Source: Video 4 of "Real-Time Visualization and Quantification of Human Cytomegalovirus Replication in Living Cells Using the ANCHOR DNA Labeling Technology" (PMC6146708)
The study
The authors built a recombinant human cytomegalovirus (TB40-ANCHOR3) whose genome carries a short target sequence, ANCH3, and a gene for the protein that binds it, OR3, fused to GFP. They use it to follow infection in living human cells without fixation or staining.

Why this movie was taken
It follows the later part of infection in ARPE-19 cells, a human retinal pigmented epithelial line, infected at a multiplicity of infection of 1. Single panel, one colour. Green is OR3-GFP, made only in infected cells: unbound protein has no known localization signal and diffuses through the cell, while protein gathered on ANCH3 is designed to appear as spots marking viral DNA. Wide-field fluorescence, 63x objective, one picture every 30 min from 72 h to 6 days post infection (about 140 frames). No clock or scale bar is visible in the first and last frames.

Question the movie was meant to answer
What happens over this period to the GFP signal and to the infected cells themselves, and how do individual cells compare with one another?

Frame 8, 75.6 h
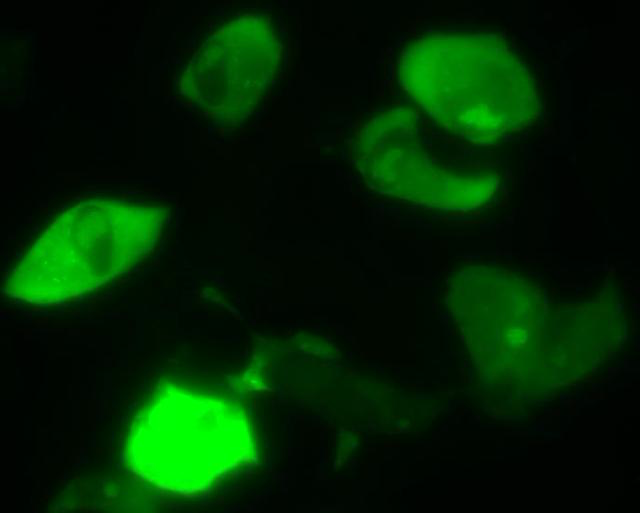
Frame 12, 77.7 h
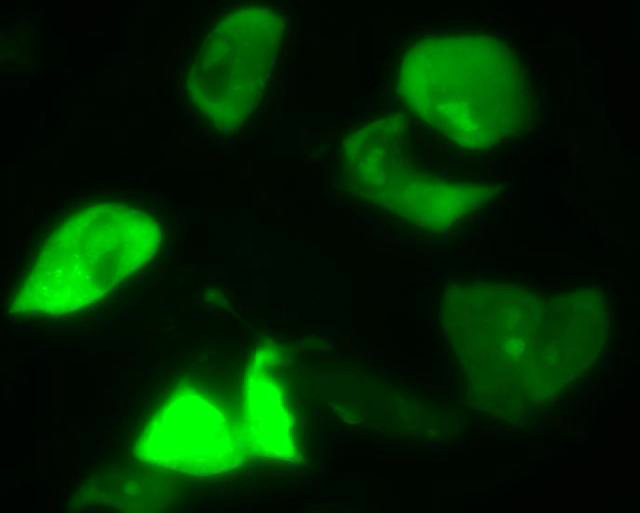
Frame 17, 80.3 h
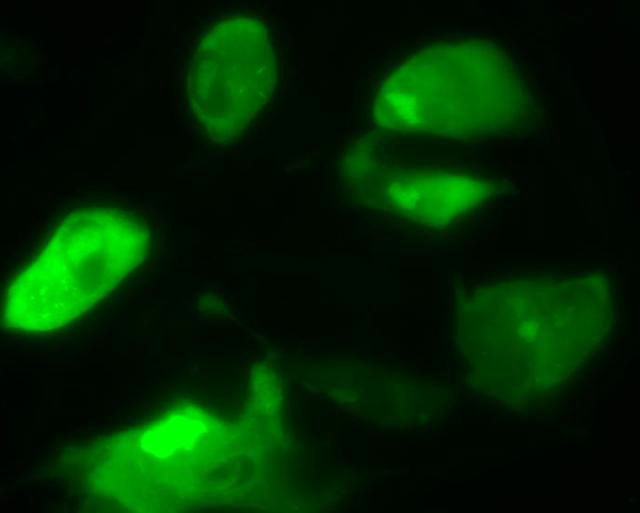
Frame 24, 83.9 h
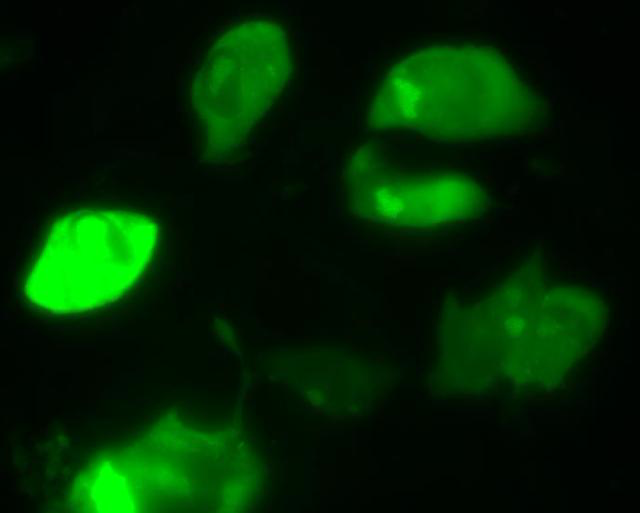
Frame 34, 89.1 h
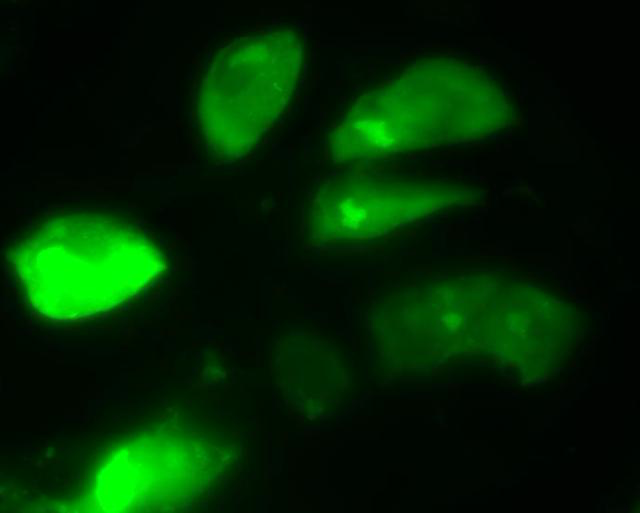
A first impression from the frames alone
Brightest cell loses most of its cytoplasmic brightness in one frame interval but keeps its bright compartment and a spread body. Seen: between 79.8 and 80.3 h the near-saturated cytoplasm drops to a moderate level, reaches past its old margins and shows a second nucleus-like outline away from the bright compartment. The level then holds for hours, and the cell crawls and contracts for days. Known: some HCMV strains make syncytia in epithelial cells, and fusion would dilute a freely diffusing protein within minutes. Inference: this is probably fusion with a reporter-poor cell, possibly the dim cell with a small focus at the lower edge. Alternatives are sudden flattening or a transient membrane rupture that reseals. Survival after a resealed rupture would be equally notable.

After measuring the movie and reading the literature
Infected cell may fuse with an unlabelled neighbour
In one of about nine labelled cells in one movie, the green protein spread within half an hour over a much larger body containing an extra nucleus-like outline, with total signal roughly conserved, as if the infected cell had merged with an unlabelled neighbour.

The decisive tests (membrane or nuclear label, dye mixing, fusion block, unclipped data) do not exist for this movie. What follows is one event, in one of about nine labelled ARPE-19 cells.

The event is real. Between frames 16 and 17 the cytoplasm of the brightest cell dims by roughly 40% or more while its bright compartment stays clipped. In the same half hour 3,823 dark pixels become part of the cell; the other 15 intervals from frame 8 to 24 give at most 94. Neighbouring cells do not change, so gain and focus are excluded.

Did the protein leave, or spread? The regional sum stays at 0.94, or 0.87-0.91 allowing for clipping, although the enlarged mass now crosses the lower edge. Loss without spread would have left about 0.66. True lysis in the same movie removes 62% in two frames and about 90% later. Rupture is therefore unlikely as the main cause, though a small loss is compatible with the data.

Spread leaves fusion or flattening, and the sum cannot separate them. For fusion, a smooth dark oval appears at the old margin and is followed for six more frames. Infected nuclei here carry bright replication compartments and nuclei otherwise look darker than cytoplasm, so an empty dark nucleus beside a bright compartment suggests an uninfected partner. Frame 1 shows one nucleus outline in the bright cell. A black strip at the right also fills, pointing to an unlabelled partner rather than the dim cell with the focus, which was leaving the field.

Against fusion, the cell is clipped in frames 2-16. Frames 13-14 have dimmer interior points, one in the bridge between two lobes, so an existing second nucleus could have been hidden. The oval is faint at first. The body later retracts. I put fusion at about 65% and flattening at 27%.

No repeat is established: 0 of 3 other movies, all MRC5 fibroblasts. The later lower mass in this movie brightens gradually and is not counted.

In the text searched and read, and in Figs 6, 10 and S1-S3, the source paper does not mention or show cell fusion. The nearest known result is syncytium formation by TB40/E adapted to ARPE-19, probably with uninfected neighbours. TB40-BAC4-derived virus, from the parent named here, tested non-fusogenic in ARPE-19 bulk assays; this both lowers confidence and is what would be new. Unclipped raw data, a nuclear stain, and sequencing UL128 and IE2 in this stock would settle it.

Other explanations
1. Sudden flattening of one cell that already had two nuclei, about 27%. For: the integrated signal would also be conserved, the cell was compact, and frames 12-14 show two lobes with dimmer interior points. Against: frame 1 shows one nucleus outline, holding the bright patch, and the oval's frame-17 site lay at or beyond the old margin. The summed signal cannot separate this from fusion.
2. Transient rupture with resealing as the main cause, about 5%. For: a 6-13% fall in sum. Against: loss without spread predicts 0.66. The same measure detects real lysis: upper-right cell 1.47M to 0.56M in two frames, then 0.15M; top-left field 4.37M to 2.21M in three. It does not explain filled new ground.
3. Overlap of a newly bright neighbour, or a focus, gain or splice artefact, about 3%. Other cells are unchanged, and overlap cannot dim the first cell.

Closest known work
Nearest: PMC7232150 (opened). TB40/E passaged on ARPE-19 makes syncytia at late times, and the authors suggest infected-with-uninfected fusion. Same: strain family, cell line, proposed partner. Differs: mixed stock, fixed staining, virtually all nuclei antigen-positive by day 6, no single event followed.
PMC12455921 (opened in part): TB40-BAC4-derived virus did not induce ARPE-19 fusion at 3 days in a split-protein assay; TB40/EE did, through UL128 and IE2 variants.
PMC10142178 (opened in part): also finds TB40 non-fusogenic in MRC-5 and ARPE-19.
PMC8537622 (opened in part): review; ARPE-19 and MRC-5 are among the more fusion-susceptible cells.
Others were seen as titles or abstract openings only; none describes a filmed single fusion of HCMV-infected cells.
Left as new, if fusion is right: one filmed event, its under-30-min mixing, and its occurrence with a BAC4-derived virus.

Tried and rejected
Exposure, focus or splice change: rejected by flat neighbouring cells. Large leakage: rejected by the sum, with real lysis as positive control; a small loss is not rejected. Finding the second nucleus before the step: inconclusive, frames 2-16 clipped, dips in frames 13-16 at the between-lobe bridge or edges. Proving the dim cell was the partner: not possible. A second sharp step in the main movie: not found; the flat cell at frames 84-140 brightens gradually (23 to 183) while the region's sum rises from 1.8M to 4.9M, so expression or movement can explain it. Later bright spot beside the first compartment in frames 42-72: origin unknown, so the second nucleus cannot be said to stay free of replication after frame 23. File 2 merger: suggestive only.

